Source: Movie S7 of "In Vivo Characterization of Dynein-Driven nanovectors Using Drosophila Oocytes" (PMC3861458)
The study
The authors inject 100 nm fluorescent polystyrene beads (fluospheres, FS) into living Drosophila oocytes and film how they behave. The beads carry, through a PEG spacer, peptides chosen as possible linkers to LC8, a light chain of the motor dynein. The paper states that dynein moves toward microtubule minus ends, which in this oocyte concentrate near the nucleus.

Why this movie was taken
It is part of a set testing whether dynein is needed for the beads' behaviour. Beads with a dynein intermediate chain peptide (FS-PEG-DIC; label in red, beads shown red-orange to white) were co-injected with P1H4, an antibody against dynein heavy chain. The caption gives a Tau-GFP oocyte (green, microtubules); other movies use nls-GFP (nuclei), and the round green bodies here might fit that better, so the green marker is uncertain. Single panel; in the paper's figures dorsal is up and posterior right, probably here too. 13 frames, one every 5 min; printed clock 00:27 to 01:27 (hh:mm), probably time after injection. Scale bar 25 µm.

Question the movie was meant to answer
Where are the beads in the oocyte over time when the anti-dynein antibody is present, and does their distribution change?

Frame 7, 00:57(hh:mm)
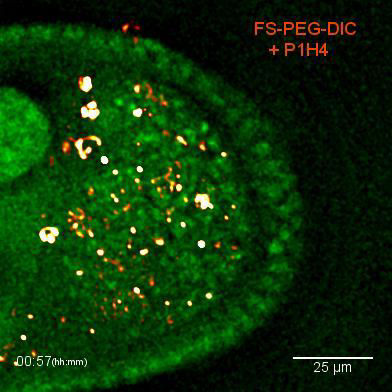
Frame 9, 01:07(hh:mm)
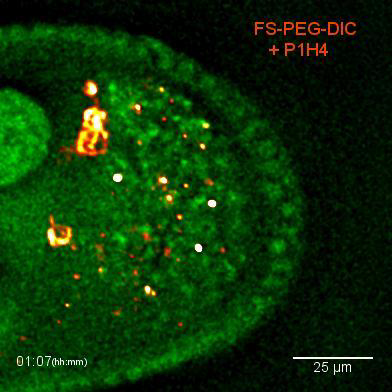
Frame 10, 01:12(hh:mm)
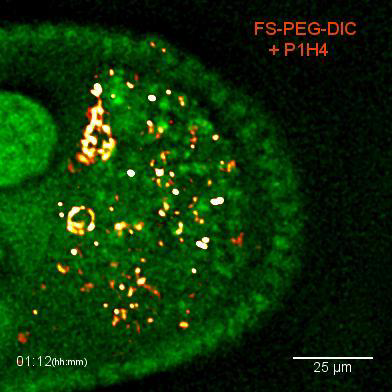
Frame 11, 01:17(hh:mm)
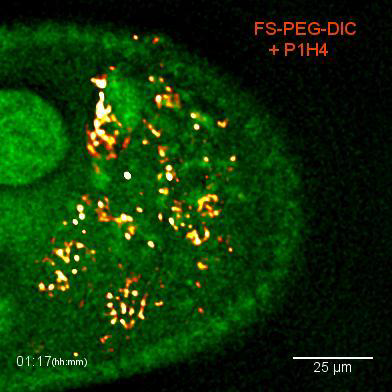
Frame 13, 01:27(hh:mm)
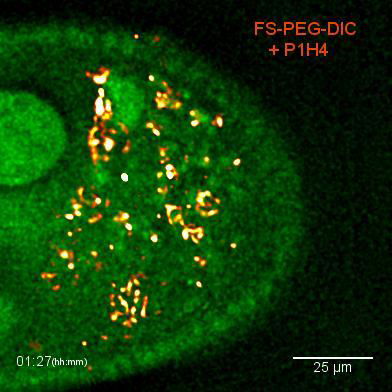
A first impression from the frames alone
Bead motion stops abruptly between 01:12 and 01:17, and the new pattern stays fixed. Seen: through 01:12 most central and posterior beads cannot be matched from frame to frame. From 01:17 to 01:27 the ventral cluster, posterior curls, dorsal groups and central clump are all recognisable in nearly the same places. One compact central clump can probably be followed from about 00:57. It shifts several µm between some frames, including about 4-5 µm from 01:07 to 01:12, and then only about 1 µm per interval. It and the anterodorsal mass remain in view across the change, so the plane may not have moved far. However, follicle nuclei blur, granules fade and the oocyte nucleus becomes clear, so depth did change. Inference: streaming may have stopped, the cytoplasm may have become more solid, or beads may have become crosslinked or caught in a network. The cause could be late antibody action, photodamage or a dying oocyte. Alternatively, a quieter depth was imaged. If mobility was lost, failure to gather late in the movie would not specifically report blocked dynein.

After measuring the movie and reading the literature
Egg cell contents mostly stop moving late on
In this one injected fly egg cell, beads and the cell's own granules are reshuffled every five minutes until about 72 minutes on the clock, then mostly hold their places for the last three frames; an egg cell with inert beads and no antibody also slowed down, so the stop need not come from blocking dynein.

The contents of a growing fly oocyte are normally kept moving by motors on microtubules. Movie S7 follows one oocyte injected with beads and an anti-dynein antibody. Three tests that would settle the cause cannot be run: there is no z-stack, no viability readout and no control-antibody movie.

The loss of motion is in the pixels. In all 10 intervals up to 01:17, 0-16% of beads have a neighbour within 0.8 um in the next frame, near chance; in both later intervals 41-45% do. Five of six clusters then move under 1 um per 5 min, while one may move 2.4 um. The frames are not duplicates.

The cell's own granules stabilise as well. Patches matching better than decoys rise from 5-13 of 35 to 25 and 24 of 35, and the median rise survives masking of bead pixels. So the beads were not merely crosslinked. The lock is incomplete: 16-17 of 20 dorsal but only 8 of 15 ventral patches. Earlier motion was real, since the follicle layer stayed matched while the interior was reshuffled.

Abruptness is less secure. Follicle matching falls to 0.46 at exactly that interval, the nurse-cell nucleus section jumps, the oocyte nucleus appears, and granule matching had already been creeping up. A quieter plane could account for part or all of the step.

Among four other movies measured the same way, none has such a step. S1, inert beads and no antibody, slows steadily, from 8 to 24 of 24 patches matched; S5 slows moderately, S2 weakly, and colcemid-treated S6 not at all. Loss of motion therefore occurs without the antibody, but the sudden form is known only from this one oocyte. Decline of the preparation is my preferred cause, at about even odds, and is inferred: ATP depletion stops vesicle and actin motion in this oocyte, and mounting can cause a hypoxia response within about ten minutes. Dynein inhibition is, from memory, linked to faster streaming, but that paper could not be opened.

The paper does not mention the arrest in the passages read. Figures 2 and 3 show stills at 45 min after injection, with a control antibody, apparently before the stop. The late frames of S7 are therefore weak evidence about dynein, but the paper's conclusion does not rest on them. Z-stacks across the transition, a control-antibody movie run past 90 min and a viability test would decide.

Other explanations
1. Refocus to a quieter plane, motion continuing elsewhere: about 30%. For: rim correlation falls to 0.46 at 10-11, nurse nucleus section jumps 5302 to 6464 px, oocyte nucleus appears and more beads come into view; 0 of 4 other movies show such a step. Against: the anterodorsal mass stays in view; slowing without such a jump occurs in S1. Not excluded.
2. Antibody-specific arrest (late P1H4 action): about 12%. For: the step is in 1 of 1 P1H4 movies and 0 of 4 others, and S7 was nearest decoy level beforehand (granule contrast and stage differ, so this is weak). Against: antibody-free S1 and S5 also slow; as recalled, Serbus et al. 2005 found dynein inhibition gives premature FAST streaming (title seen in a check, text not available).
3. Whole-chamber shift or contraction at 10-11: about 5%. Explains the several-pixel anterodorsal shift, not the later stability.
4. Beads crosslinked or trapped while cytoplasm moves: about 3%. Against: bead-free granules stabilise.
5. Repeated frames or display artefact: under 1%.

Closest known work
Nearest, opened: PMC5688094. Same: granule (vesicle) and actin motion in Drosophila oocytes nearly stops, there after deliberate ATP depletion; colchicine removes persistent flow. Differs: no beads, antibody or spontaneous stop. Left as new: only an unreported spontaneous loss of motion in one published P1H4 movie, cause unknown.
PMC2761730 (opened): hypoxia response within about 10 min in mature oocytes, seen in coverslip-covered preparations. Differs: protein relocalisation, not streaming.
PMC2034408 (opened): actin mesh, kinesin, slow versus premature fast streaming; no spontaneous stop in passages read.
PMC3823658 (opened): dynein and oskar mRNA; nothing on streaming arrest in passages read.
Serbus et al. 2005, tried as PMC1534125: not available, recalled only, a lead.
PMC4850707 (abstract only): solid-like cytoplasm on acidification in dormant cells; analogy.

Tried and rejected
Repeated or spliced frames: rejected. Early decorrelation as focus jitter: rejected by the rim control. Bead bleed-through as the granule result: rejected by masking. Bead-only trapping: rejected. Whole-frame correlation not relied on, since stable masses inflate it (S2, S3). My earlier reading that all regions lock was narrowed: ventral granules are locked in 8 of 15 patches. Refocus as sole cause: not excluded. S4 could not be opened (movie limit).

